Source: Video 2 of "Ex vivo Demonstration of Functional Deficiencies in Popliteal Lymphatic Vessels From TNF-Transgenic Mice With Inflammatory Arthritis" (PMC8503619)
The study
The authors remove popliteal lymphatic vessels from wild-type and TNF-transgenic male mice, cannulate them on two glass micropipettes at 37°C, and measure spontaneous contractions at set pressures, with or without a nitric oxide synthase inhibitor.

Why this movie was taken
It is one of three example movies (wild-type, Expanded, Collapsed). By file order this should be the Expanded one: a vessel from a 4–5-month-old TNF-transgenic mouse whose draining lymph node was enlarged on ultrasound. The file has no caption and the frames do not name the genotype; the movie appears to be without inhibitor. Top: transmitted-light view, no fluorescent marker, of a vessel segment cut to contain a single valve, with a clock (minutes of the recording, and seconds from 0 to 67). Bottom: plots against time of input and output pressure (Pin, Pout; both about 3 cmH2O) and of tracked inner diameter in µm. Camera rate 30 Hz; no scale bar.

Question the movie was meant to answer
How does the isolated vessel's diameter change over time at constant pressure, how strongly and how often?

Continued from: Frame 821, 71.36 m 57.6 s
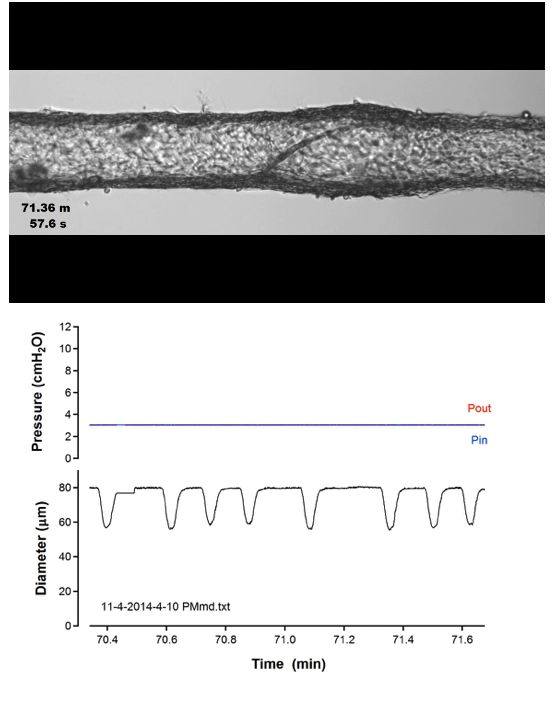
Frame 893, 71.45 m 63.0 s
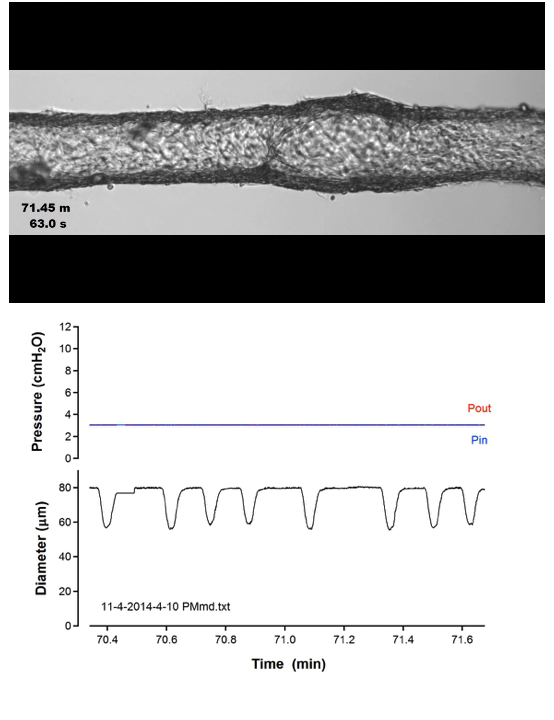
The lymphatic muscle rests, then fires its seventh filmed contraction. The tube upstream is full by about 59.4 s, the sinus and the tube downstream by about 60–61 s. The wall then rests to about 62.0 s. By 63.0 s the tube on both sides of the sinus is narrower and thicker-walled. The downstream tube again led, from about 62.2 s, while the stretch beside the valve first swelled slightly, which again fits excitation spreading upstream and fluid being pushed back.

The leaflet, straight at 62.0 s, is now folded into an upstream-bowed fan across the entrance of a rounded sinus that keeps nearly its resting width. This again suggests downstream fluid pushing a probably closed valve, though sealing remains unseen.

The interval of roughly 8 s matches the trace's last gap and confirms the predicted onset, so the seven contractions filmed so far correspond to dips two to eight. Intervals of about 8, 8, 12, 16, 9 and 8 s average near six beats per minute, so the pacemaker is irregular but still able to resume a quick rhythm. Dips from 80 to about 57 µm imply that roughly half the lumen's cross-section is lost per beat, so the muscle still contracts substantially; whether inflammation has weakened it needs the wild-type comparison.

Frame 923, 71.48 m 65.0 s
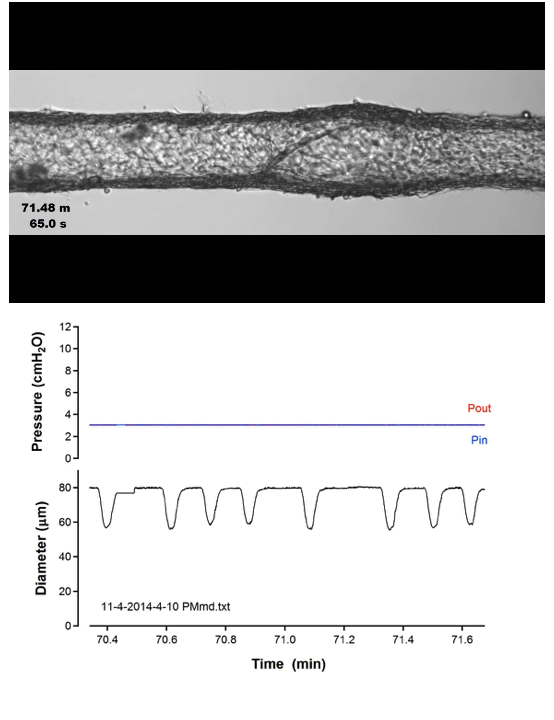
The lymphatic muscle takes its seventh filmed contraction through its peak and starts to relax. The tube upstream of the valve is narrowest near 63.5–63.7 s, is widening by about 64.2 s and is still short of resting width at 65.0 s. Calcium removal probably lowers wall tension, so the unchanged 3 cmH2O filling pressure can stretch the muscle out again.

The valve leaflet remains a tight fan, bowed upstream against a round sinus, until about 64.2 s. It then unfolds into an oblique line within about 1 s as the sinus narrows slightly. The tube downstream is still contracted at 65.0 s, so its relaxation is not needed before the leaflet unfolds. More likely, pressure evens out across a probably closed valve as the upstream tube refills, or late sinus shortening changes its shape; flow is not visible.

Matched to the trace's eighth dip, this beat reaches only about 59 µm after an 8 s rest, in keeping with slightly weaker strokes after short pauses.

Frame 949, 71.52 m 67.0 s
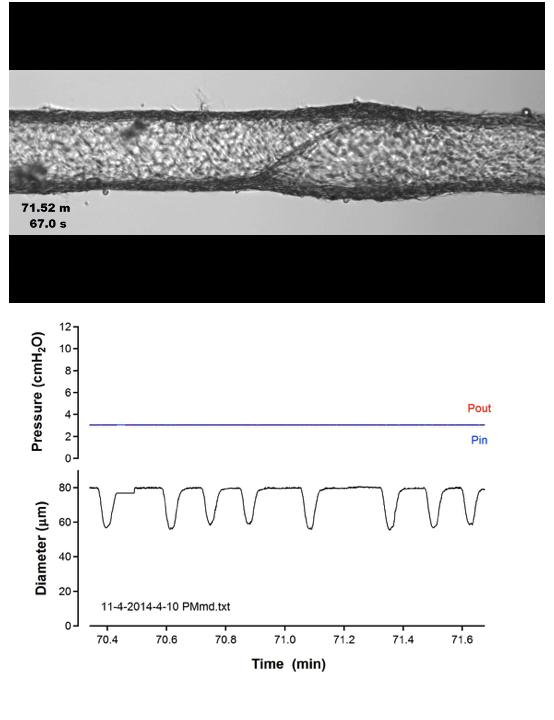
The lymphatic muscle finishes relaxing from its seventh filmed contraction and the vessel returns to its resting, filled state. The tube upstream is close to full width by about 65.5 s, while the sinus and the tube downstream are still widening at 66.0 to 66.8 s and are nearly full by 67.0 s. Downstream muscle, usually the first to shorten here, thus also appears to reopen last, probably because calcium falls or crossbridges release more slowly there, or because refilling past the valve takes longer.

The leaflet, slightly curved at 65.0 s, is drawn into a longer straight line as the wall expands, consistent with a valve resting open without a pressure gradient.

The trace ends just after its eighth dip, as the roughly 10 s offset predicts. Every filmed beat was followed by full refilling at constant pressure: this vessel varies mainly in beat timing and only slightly in stroke depth. One vessel cannot separate inflammation's effect from normal variation.

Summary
The lymphatic muscle acts as a pacemaker-driven pump. At a steady 3 cmH2O it stays relaxed and filled, shortens abruptly, then lets pressure refill the lumen. Calcium entry after spontaneous action potentials is the known trigger in other lymphatics. Eight contractions were filmed, starting near 0.8, 9.0, 16.8, 29.3, 45.6, 54.4, 62.1 and 70.2 s (the last after the final note). The upstream tube contracted and reopened in about 4 s and the downstream tube took a second or two longer, much the same in every beat, so the rest between beats is what varied (intervals about 8, 8, 12, 16, 9, 8 and 8 s).

Every contraction began in the tube downstream of the valve, while the sinus entrance swelled by 1–2%. The leaflet, straight and probably open at rest, folded upstream into a fan, and the sinus kept nearly its resting width between narrowed tubes, as at 63.0 s. As the upstream tube reopened, the leaflet straightened and the sinus narrowed by about 6%, as at 11.8 s; the downstream tube reopened last. This fits a valve closed by downstream pressure and then reopened, but flow was not visible. The vessel returned to nearly its starting calibre by 67.0 s.

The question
The movie answers this clearly for one vessel. The trace holds at 80 µm and dips eight times in about 80 s, roughly six per minute. Each dip reaches 56–59 µm, a stroke of 21–24 µm that removes about half the lumen's cross-section if the lumen is round. Pin and Pout stay flat, so the muscle generates the change. Frames at 0.0, 35.9 and 67.0 s show the filled state; 63.0 s shows contraction.

The trace's time axis reads about 10 s later than the image clock, so its dips two to eight are the first seven filmed beats. The flat 77 µm step after the first dip is probably a tracking fault; it falls before filming.

In the companion recordings at the same 3 cmH2O, the probable wild-type vessel narrows from about 65 to 21–25 µm, nearly two thirds, about five times per minute. The probable Collapsed vessel narrows from about 98 to 87–90 µm, about a tenth, also about five times per minute. This vessel's stroke of about 29% lies between them without a slower rate, which suggests a loss of stroke strength more than of pacing. It is one vessel each, with identities taken from file order, so the cause and any part played by nitric oxide stay open without group data and inhibitor recordings.

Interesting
1. In the trace, strokes were slightly deeper after long rests (about 56 µm after 12–16 s, about 59 µm after 8 s) without extra filling. The eighth filmed beat weakens this: after only about 8 s the upstream tube narrowed as much as after the long rests. Calcium channels or stores may recover more fully, but confidence is low. Pacing the vessel at set intervals with calcium imaging would test it.

2. Contraction reached the downstream tube about one clock step (0.2 s) before the upstream tube in all eight beats, against the valve's probable direction, which could close the valve before the upstream tube squeezes. Starting downstream at equal pressures is common in other mouse popliteal lymphatics (PMC7600536), and backward conduction is also favoured in rat mesenteric ones (PMC12148206), so it need not be due to disease. I am fairly sure of the order, less of closure. Diameter tracking at several sites at a higher frame rate, with micropressure on both sides of the valve and tracer particles, would test both.

3. Rests lengthened to 16 s and then shortened again, with no visible drift in resting calibre. The probable wild-type trace is uneven too, so irregularity alone is not a sign of inflammation. Pacemaker depolarisation may fluctuate, or beats may fail to start or to reach this segment. I am sure of the irregularity, not its cause. Membrane-potential recording along the whole vessel, with and without nitric oxide synthase inhibition, could separate these.

